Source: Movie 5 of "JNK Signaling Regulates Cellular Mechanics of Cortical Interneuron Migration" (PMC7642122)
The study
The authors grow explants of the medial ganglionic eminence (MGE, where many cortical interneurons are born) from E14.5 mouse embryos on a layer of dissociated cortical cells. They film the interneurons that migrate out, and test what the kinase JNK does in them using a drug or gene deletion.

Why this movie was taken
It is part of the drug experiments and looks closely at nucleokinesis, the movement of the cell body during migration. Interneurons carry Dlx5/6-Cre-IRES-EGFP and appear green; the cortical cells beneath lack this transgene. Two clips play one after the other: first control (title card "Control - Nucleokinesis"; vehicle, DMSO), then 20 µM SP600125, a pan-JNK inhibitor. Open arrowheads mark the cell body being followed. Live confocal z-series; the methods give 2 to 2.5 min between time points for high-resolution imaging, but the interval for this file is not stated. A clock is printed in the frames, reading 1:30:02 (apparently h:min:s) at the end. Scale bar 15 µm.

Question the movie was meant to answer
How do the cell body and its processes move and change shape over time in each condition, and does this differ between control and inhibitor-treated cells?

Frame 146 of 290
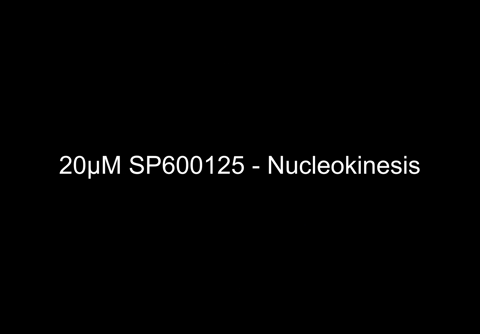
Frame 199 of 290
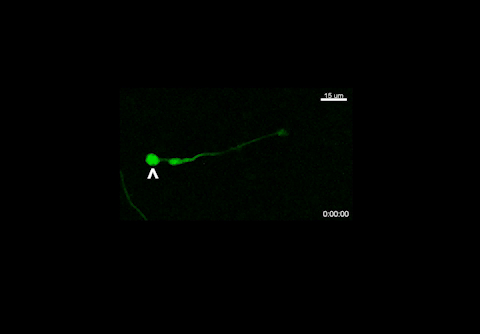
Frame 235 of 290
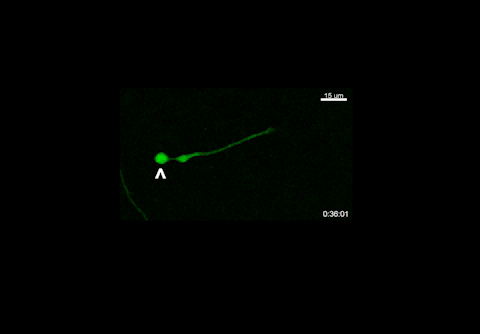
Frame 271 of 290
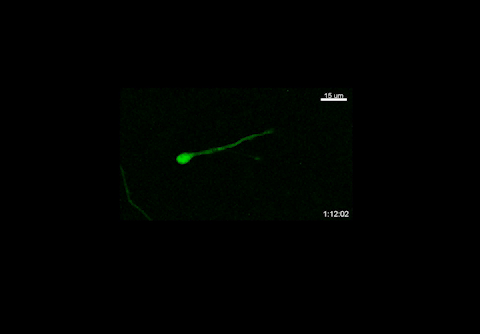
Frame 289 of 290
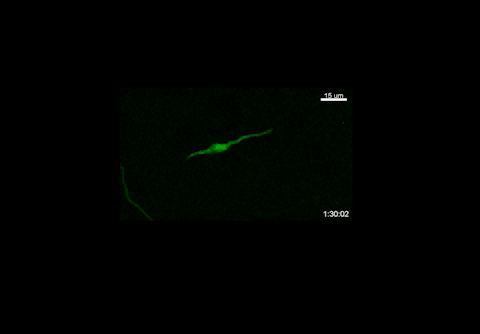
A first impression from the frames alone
The swelling re-separates from a stationary soma and the neck stretches again. Seen: the soma nearly reaches its swelling by about 0:12-0:14 and then hardly moves. By 0:32 the swelling is a compact bulge farther ahead on a thin, longer neck. The soma arrives only at about 0:40. Established: swelling formation normally precedes nuclear movement, and myosin II behind the nucleus is required for that movement. Inference: the swelling can advance or re-form in a second cycle without triggering nuclear movement, so the step that fails or is delayed may be coupling or triggering rather than swelling formation. This is one cell, and SP600125 also affects other kinases.

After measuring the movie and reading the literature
Neck re-lengthens before a delayed nuclear step
In one drug-treated migrating neuron, the cell body crept towards the bulge ahead of it and stopped; the back of the bulge then drew forward, lengthening the thin neck between them, and the cell body jumped forward a few minutes later.

What cannot be decided comes first. This is one event in one cell with one GFP label. Whether the drug, JNK, the centrosome or myosin causes it is untested, and the needed comparison of rates in vehicle and drug cells cannot be made from these clips.

A migrating interneuron moves in jumps: a bulge of cytoplasm forms ahead of the cell body, joined by a thin neck, and the nucleus then enters it. The question was whether in the SP600125 clip the bulge set off a second time while the cell body failed to follow.

The core observation is real. At 2-min sampling the neck shortens from about 4.5 to 2-3.5 µm, stays short until about 0:22, and lengthens to 6.8 µm at 0:32. Three thresholds agree in direction, not in size or onset. The cell body stands still from 0:12 to 0:32, after a 4.5 µm approach.

Two parts need correcting. The front of the bulge stays in place while its rear draws forward about 4 µm. Its centre of mass therefore shifts 2.3 µm, and its brightest point jumps forward once and partly returns; these favour the first reader, but the distance from cell body to peak falls while the neck lengthens. Signal leaves the bulge and rises distally, yet the sums do not balance and total signal dips, so distal flow is inferred only. Second, the step is not missing: the cell body moves about 9 µm at 0:38-0:42.

Neck lengthening was followed by a move in 2 of 2 cases in this cell (again about 1:00-1:20, then 1:24-1:30) and in 1 of 1 measurable wild-type cell. Published series show the same order in Fig. 3A and 5A. The approach, hold and re-lengthening together were seen in 0 of 2 other SP600125 cells, and not in the wild-type cell. Gap scatter of 1-3 µm in those harder clips means the effect is modest.

The source paper already reports longer pauses and longer swellings with SP600125, and Fig. 3B shows a swelling ahead of an unmoving soma. JNK-deleted cells show the opposite, shorter pauses and swellings (Fig. 5E-F), so the hold cannot simply be assigned to JNK loss in the interneuron. Earlier work separates frontal advance from nuclear movement. What is left as new is one cell's time course within a cycle.

Conclusion: a genuine, single, modest re-lengthening of the neck, best read as part of one prolonged cycle. A failed second cycle is not supported.

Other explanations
A. A second swelling cycle that fails to trigger nuclear movement (first reader): 0.12. For: soma still from 0:12 to 0:32 while the gap about doubles; peak shifts forward at 0:18. Against: 0 new swellings seen to leave the soma, the front is fixed, signal falls, and the step follows.
B. Delayed nuclear propulsion with mispositioned centrosome. Explains the hold, not the re-lengthening, so may coexist with the best explanation; 0.5 that it contributes, untested here. For: the swelling had lasted at least 38 min (paper's SP600125 mean 18.31 min); centrosomes are often absent from swellings (Fig. 6E); in 2 of 2 Movie 9 SP600125 cells the centrosome is left behind the soma at the jump. Against: no label in this cell.
C. Ordinary cell-to-cell variation, not due to the drug. Cannot be excluded: one event, and SP600125 has other targets. JNK-deleted cells show shorter, not longer, swellings and pauses (Fig. 5E-F), which speaks against assigning the long hold to loss of JNK in the interneuron.
D. Imaging artefact: 0.08. Against: consecutive time points, same direction by width and three thresholds. For: total signal dips at 0:32-0:34, and the thin neck may fall below threshold, so the size may be exaggerated.

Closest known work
Nearest: PMC7642122 (opened, the source). Same clip, drug and cell type; prolonged swelling and pause already reported. Left as new: only the within-cycle time course of one cell (approach, hold, re-lengthening).
PMC5532600 (opened, passages): review of the swelling-then-nucleus cycle; in locomoting cortical neurons blebbistatin or myosin IIB knockdown blocks the nucleus but not centrosome movement. Same idea of separable steps; no neck re-lengthening in the passages read.
PMC2440755 (opened, passages): dilation precedes nuclear steps in cultured cortical neurons, mainly excitatory; cites near-constant centrosome advance with saltatory nucleus. No neck measurement in the passages read.
PMC4522564 (opened, passages): MGE cells with swelling separated from soma by constrictions in the normal cycle.
PMC10776482 (opened, passages): NDEL1 variant widens nucleus-centrosome distance in radially migrating neurons.
PMC10695954, PMC5847171: search abstracts only, not opened.

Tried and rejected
A check: kymograph crop cut through the soma; discarded and redone in a check. Straight-line gap profiles are unreliable in the control clip (branches, arrowhead), in Movie 9 after the soma leaves its trailing blob behind, and in WT after about 0:35; those values are not used. Movie 9 cell 1: gap narrows to about 2-3.5 µm and varies by about 1-1.5 µm before the jump near 0:23, with no clear re-widening; its early approach is visible in the kymograph mainly as movement of the soma's rear, its front hardly moves, so it is weak support for 'approach and hold'. Movie 9 cell 2: gap fluctuates between about 1 and 4 µm at the low threshold, inconsistent across thresholds. This 1-3 µm scatter means the 3.4-4.5 µm change in the main clip is only modestly above the method's noise in harder clips. Movie 10: too crowded to measure; a cell there keeps a swelling ahead of its soma for most of the clip. Movie 4: the pair forms but the clip ends before a step. A missing test, the rate of re-lengthening in vehicle versus drug cells, cannot be run with one or two usable cells per condition. Six searches found no description of the sequence; they cover only titles and abstracts of open papers.

